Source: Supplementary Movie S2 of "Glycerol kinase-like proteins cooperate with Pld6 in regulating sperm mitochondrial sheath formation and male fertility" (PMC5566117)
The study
The authors made mice lacking Gykl1 or Gk2 with CRISPR/Cas9 and examined male fertility, sperm and sperm mitochondria. Both proteins are found in the testis.

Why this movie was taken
It accompanies the computer-assisted sperm analysis, which measures the percentage of motile sperm, swimming velocities, sideways head movement and beat frequency. Sperm were collected from the cauda epididymis (19-week-old mice) into 3% BSA in DMEM/F-12 at 37 °C. The file has one field of view inside a black border, with the genotype printed in it: the first frame is labelled WT (wild-type) and the last Gk2-/- (homozygous knockout), so two clips appear to be joined one after the other and show different samples. Sperm appear bright on a dark background; no fluorescent marker is mentioned for this analysis. Frame interval, playback speed and scale are not given.

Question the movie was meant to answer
How do sperm from wild-type and Gk2-/- males move, and does their movement differ?

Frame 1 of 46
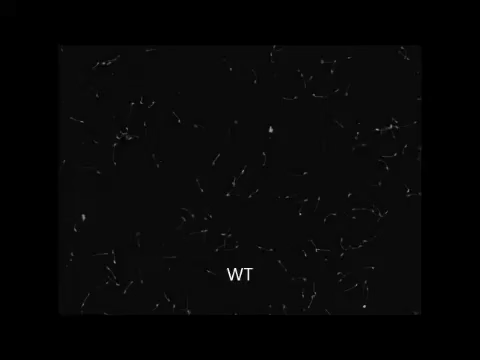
These are wild-type mouse sperm, released from the cauda epididymis, where they are stored mature but largely quiescent, into warm medium that lets them swim. Each cell has a compact head carrying the DNA and a long flagellum. In mammalian sperm generally, dynein motors slide the axoneme's microtubule doublets using ATP, and regulated sliding becomes a travelling bend that pushes the cell forward. A helical sheath of mitochondria wraps the midpiece, while glycolytic enzymes line the principal piece; in mouse, glycolysis supplies much of the ATP for beating. Bicarbonate and calcium, acting through cAMP/PKA and CatSper, tune the beat, and albumin promotes capacitation by removing cholesterol.

Gk2 is a testis glycerol kinase-like protein, and the study examines sperm mitochondria, so the comparison asks whether losing it compromises the flagellum's structure or power. This clip sets the wild-type reference.

The sperm are mostly dispersed as single cells pointing in all directions, with a few overlapping or clumped. Many heads trail a thin flagellum, some bent into an arc and others nearly straight, which fits cells caught at different beat phases. Immotile sperm can also be bent, however, so one frame cannot show who is swimming; fine midpiece detail is unresolved too.

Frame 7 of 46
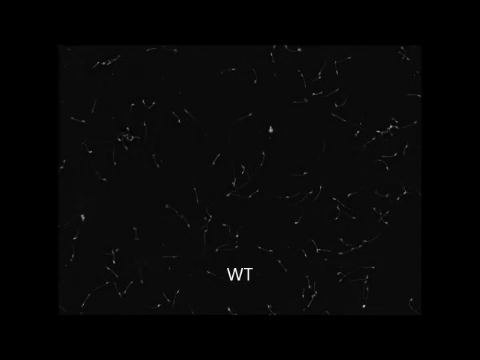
Part of this wild-type population is actively swimming, so dynein in those axonemes is being fuelled and switched. One free cell left of the large clump on the right goes from curled to arced to almost straight, while its head shifts only a little. Others advance by roughly one to nearly two head-plus-midpiece lengths, still less than half a whole sperm, as their flagella re-bend. Such reversals are expected when dynein activity alternates between opposite sides of the axoneme. At this scale water gives no coasting, so progress needs continued beating. Motile cells travel in different directions while neighbours stay put, which rules out bulk flow.

Many sperm keep the same place and shape throughout, including arced ones, so a bent tail here does not mean a beating one. They are probably dead, damaged or stuck to the glass; an immotile fraction is usual in cauda samples. The clumps also stay put as groups, but some of their members flick or change shape, so they are probably tethered rather than all dead. Without a frame interval, speed and beat frequency cannot be read.

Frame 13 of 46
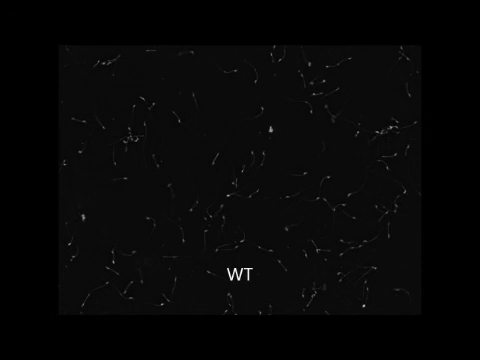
The motile wild-type sperm keep converting bend reversals into forward progress. One cell in the middle of the field stays on course while its head and midpiece tilt first to one side, then the other, in successive images. Forces that bend a free flagellum also turn the head the opposite way, so this yaw is the sideways head movement CASA scores, and it makes the head's path longer than its net advance. Nearby, one sperm swims toward the label and another away from it, both re-bending as they go.

Some tails hook deeply, including the cell just above the label, but repeated asymmetric bends would be needed to call this hyperactivation. The beat reverses almost every image and may be undersampled.

The immotile cells remain unchanged. The rounded clump shifts and rearranges its projecting parts without leaving its place, so some members probably beat while adhesion or entanglement cancels their progress.

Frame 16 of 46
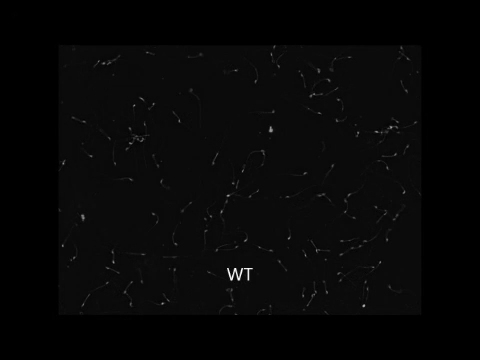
The motile wild-type sperm keep beating, and some now show that their beat is not confined to one plane. One cell right of centre in the field, swimming away from the label, hardly advances at first as its head swings sideways and blurs, then moves on by about one head-plus-midpiece length as it sharpens and straightens. A head leaving focus and returning suggests out-of-plane bending or rolling about the long axis, which in mouse sperm helps average out an asymmetric beat and keep the path straight. Motion blur could contribute.

Above it, another sperm goes from arced to straight to oppositely arced to straight again, progressing by less than the length of its head and visible midpiece. Farther down, a third swings its tail round and heads off in a new direction.

Neighbours also limit progress: one sperm's head stalls beside an immotile cell while its midpiece pivots around it, probably through contact or transient adhesion. Power generation alone therefore does not set net velocity. The immotile fraction is unchanged.

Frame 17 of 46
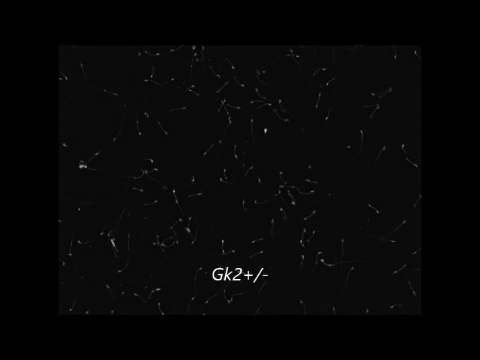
These are now different sperm, from a Gk2 heterozygous male, so nothing that differs from the previous frame is a response by the wild-type cells. The heterozygote adds a gene-dose test: does one working Gk2 copy suffice for swimming? Mouse Gk2 is autosomal, so after meiosis about half of this male's sperm should carry the null allele. Spermatids generally share RNA and protein through cytoplasmic bridges, however, so null-allele sperm may still have received Gk2 product. If sharing is efficient, the population should swim fairly uniformly; if not, two classes could emerge.

The sperm show recognisable heads with attached flagella, some nearly straight and others arced or S-shaped, and they are again mostly dispersed with a few clusters. They thus show no obvious gross deformity, but the mitochondrial sheath is unresolved. This single image cannot separate beating cells from immotile ones, so their motility remains to be seen.

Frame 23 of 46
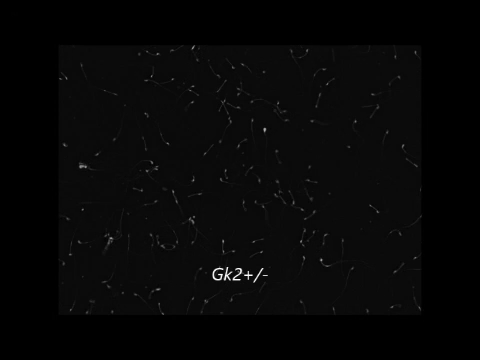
One working Gk2 copy is enough for at least part of this male's sperm to beat and swim, so the axoneme and its ATP supply are working in those cells. Two neighbours above the left-hand tangle advance side by side, each by about one head-plus-midpiece length, reversing their bends as they go. Near the right edge, others head in different directions, again ruling out drift.

The clump at lower left swings its projecting midpieces back and forth while staying anchored, so some members are generating force without net travel. In the looser group right of centre, sperm converge and then spread apart, which looks like crossing paths rather than firm agglutination.

Many cells, including the L-shaped pair above the label, never change. This motile/immotile mix also occurred in wild type, so it cannot be read as two allele classes; efficient product sharing remains plausible but untested. A subtle drop in speed or motile fraction would need CASA counts.

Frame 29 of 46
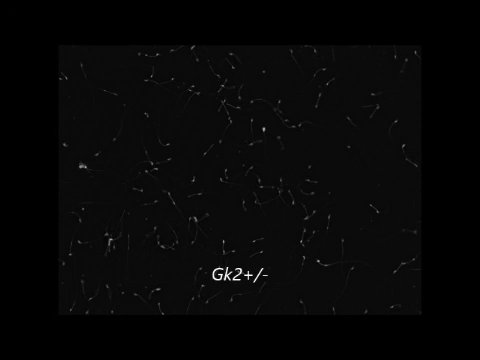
Heterozygous sperm are sustaining repeated beat cycles, so ATP supply and dynein control hold up in the motile cells through this short clip. A slightly defocused cell right of centre alternates between a C-shaped and a straighter midpiece, returning to the C after three images, while its head swings sideways yet gains ground. A bright-headed cell to the right of the label flexes with a similar recurrence but hardly advances, probably because its head is adhering. This rhythm may be undersampled and gives no beat frequency.

Among free swimmers, one above the centre travels about a head-plus-midpiece length leftward to meet a cluster; another, nearer the centre, turns and then progresses. One member of the tangle above the label extends steadily outward, suggesting it is working free, though a swing on a tether could look alike.

The L-shaped pair and many others remain still. Nothing here separates these swimmers qualitatively from wild type, but a modest gene-dose effect would still escape the eye.

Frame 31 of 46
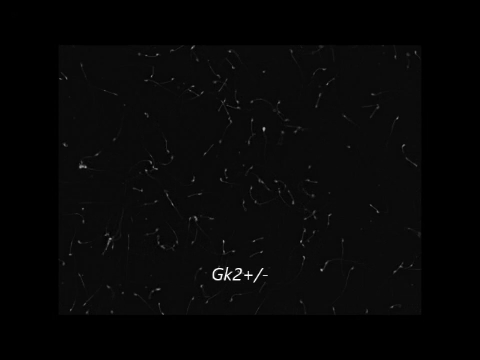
Heterozygous sperm are still producing strong, alternating bends, and their surroundings largely decide whether that work becomes travel. Near the centre, one sperm turns until its head overlaps a stationary neighbour, then gains almost no further ground, as it would if contact or adhesion absorbs its thrust. Just to its left, another sperm changes from nearly straight to arced while its head advances by less than a midpiece.

A nearby sperm hooks progressively while its head moves mainly sideways. That could be one large-amplitude stroke or a held bend; repeated asymmetric strokes would be needed to suggest hyperactivation. The bright-headed cell beside the label straightens, then reverses its bend with mostly sideways head movement, which still fits partial attachment.

The member protruding from the tangle above the label keeps going head-first until its midpiece is nearly clear of the others, so its beat is probably pulling it free, although its tail may still be caught. The immotile cells are unchanged. Over this clip slightly under half of the bright head-and-midpiece objects move, against roughly three in five in the wild-type field; one field each cannot say whether that is a dose effect.

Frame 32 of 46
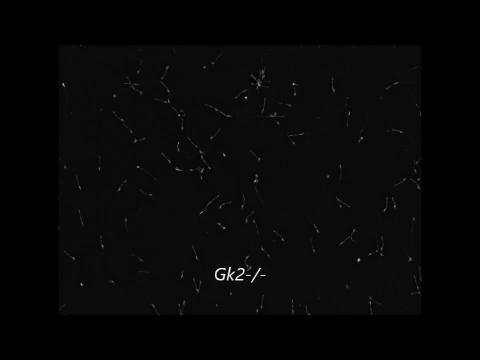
These are now sperm from a Gk2-null male, a third separate sample, so the change from the heterozygote is not a response by the same cells. No spermatid here carries a working Gk2 allele, so sharing through cytoplasmic bridges cannot rescue any of them. Other work reports that losing either Gk2 or Gykl1 alone causes infertility with a disordered mitochondrial sheath [PMC6473107], so Gykl1 cannot fully stand in.

The null male still releases sperm with distinct heads and attached flagella, so their basic assembly does not require Gk2. The bright rods are mostly head plus midpiece, and many are rather straight. Where the fainter principal piece shows, it sometimes leaves the midpiece at a sharp angle, or appears on the head side as if folded back. That matches the bend near the annulus, the midpiece's far end, reported in other Gk2-null sperm together with misarranged mitochondria [PMC6473107]. A few immotile heterozygous cells look similar, and overlapping tails could mimic it; the sheath itself is unresolved. Whether the straight rods are beating, the next images must decide.

Several sperm radiate from a starburst cluster near the top, probably adhering at its centre.

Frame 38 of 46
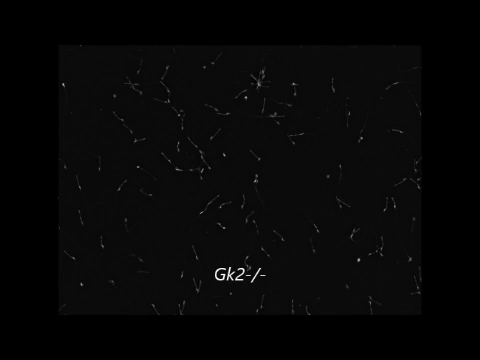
Gk2-null sperm are mostly not beating: nearly all heads and midpieces keep the same place and shape throughout. The straight rods noted at the start therefore belong mostly to cells without a visible beat, rather than to swimmers caught in a straight phase.

Force generation is not abolished, though, and at least one cell turns it into travel. At lower right, a sperm reverses its midpiece bend while advancing by about one head-plus-midpiece length, sliding over a C-shaped neighbour that stays still. It appears to move midpiece-first, its head trailing and a faint line of tail behind the head. A tail folded back at the annulus would probably push a sperm this way round. Below and left of the starburst, another sperm alternates between a straighter and a kinked shape with its head nearly fixed, so contact or adhesion may absorb its thrust.

These axonemes thus retain working dynein and ATP; other work found normal axonemes in Gk2-null sperm [PMC6473107]. A disorganised mitochondrial sheath probably impairs midpiece mechanics or energy supply; because mouse principal pieces also rely on glycolysis, ATP shortage alone is not established. Dead cells, sticking or sample handling could contribute.

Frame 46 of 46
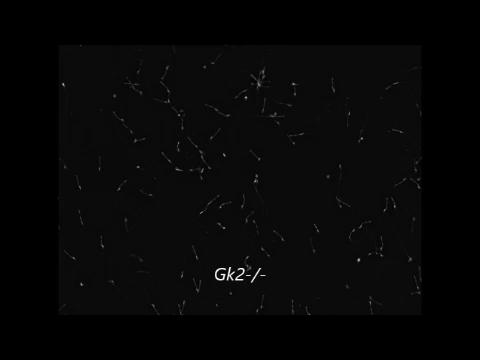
The Gk2-null population still scarcely travels: nearly all cells hold place and shape to the end. The exception is the same sperm at lower right, which clears its C-shaped neighbour and keeps going midpiece-first, curving one way and then the other. The two now lie end to end and could pass for one unfolding arc, but the neighbour has not moved. Over the clip the swimmer has covered about two head-plus-midpiece lengths; the fastest wild-type and heterozygous sperm covered about three in a similar number of images. Its slow progress with real bend reversals shows that losing Gk2 need not abolish an effective beat. The sperm below and left of the starburst still flexes with its head almost fixed, and a group near the right edge shifts slightly.

Wild-type and heterozygous samples both contained many free swimmers, so one Gk2 copy supports visible progress whereas losing both coincides with near loss. Other work places Gk2 at spermatid mitochondria, interacting with Pld6, and finds the sheath misarranged before the tail bends in the epididymis [PMC6473107]. The defect thus probably begins as spermatids build the midpiece. The movie cannot separate poor energy supply from faulty mechanics; viability tests and replicate CASA counts are needed.

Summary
Mouse sperm swim when ATP-fuelled dynein slides the axoneme's microtubule doublets, producing alternating bends that must be sustained because water gives no coasting at this scale. The movie joins three samples, not one time course; only frame numbers give timing.

Wild-type sperm (frames 1–16) include many free swimmers that reverse their bends, yaw their heads and advance in different directions, alongside immotile or tethered cells. Gk2 heterozygous sperm (frames 17–31) likewise beat repeatedly and travel, although contact or adhesion stalls some. Gk2-null sperm (frames 32–46) have heads and attached flagella, but nearly all hold place and shape. One at lower right does travel, apparently midpiece-first, by about two head-plus-midpiece lengths past a motionless C-shaped neighbour; another flexes below and left of the starburst cluster without travelling.

Other work reports misarranged midpiece mitochondria in Gk2-null spermatids, then tails bent near the annulus in the epididymis, with normal axonemes [PMC6473107]. The defect probably begins in spermatids and impairs midpiece mechanics or energy supply. The sheath is unresolved here.

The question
The movie answers partly: movement differs strikingly in these fields. Roughly three in five bright head-and-midpiece objects move in the wild-type clip, slightly under half in the heterozygote and only about one in forty in the null. The fastest wild-type and heterozygous sperm cover about three head-plus-midpiece lengths within a clip, so one Gk2 copy supports full-looking swimming. The companion Gykl1 movie shows the same order, with almost no movement in its null, but its wild-type field is more active than this one, so the heterozygote's lower share is not evidence of a dose effect.

One field per genotype, an unknown frame interval and no viability test prevent firm estimates of motile percentage, velocity or beat frequency, and leave death, sticking or handling as contributors. Nor does the movie show the mechanism.

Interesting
First, one null sperm travels and another bends in place (frames 32–46), so dynein and some ATP remain functional in them. I am fairly sure of both movements, but not of why the rest are still. Demembranated sperm reactivated with ATP, plus ATP assays and viability staining, would separate axonemal, energy and survival defects.

Second, some null tails seem to leave a straight midpiece at a sharp angle or fold back past the head, and the one traveller appears to move with its head trailing. A hairpin bend at the annulus would explain both, so a sperm could beat yet swim the wrong way round. Confidence is moderate, because tails are faint and overlap. High-speed imaging at higher magnification, with an annulus marker, would test it.

Third, heterozygous sperm show no obvious allele-specific classes (frames 17–31), perhaps because spermatids share Gk2 product through bridges. Confidence is low because wild type also has immotile cells. Genotyping sorted motile and immotile sperm, with single-cell Gk2 staining, would test whether the null allele is enriched among immotile cells.

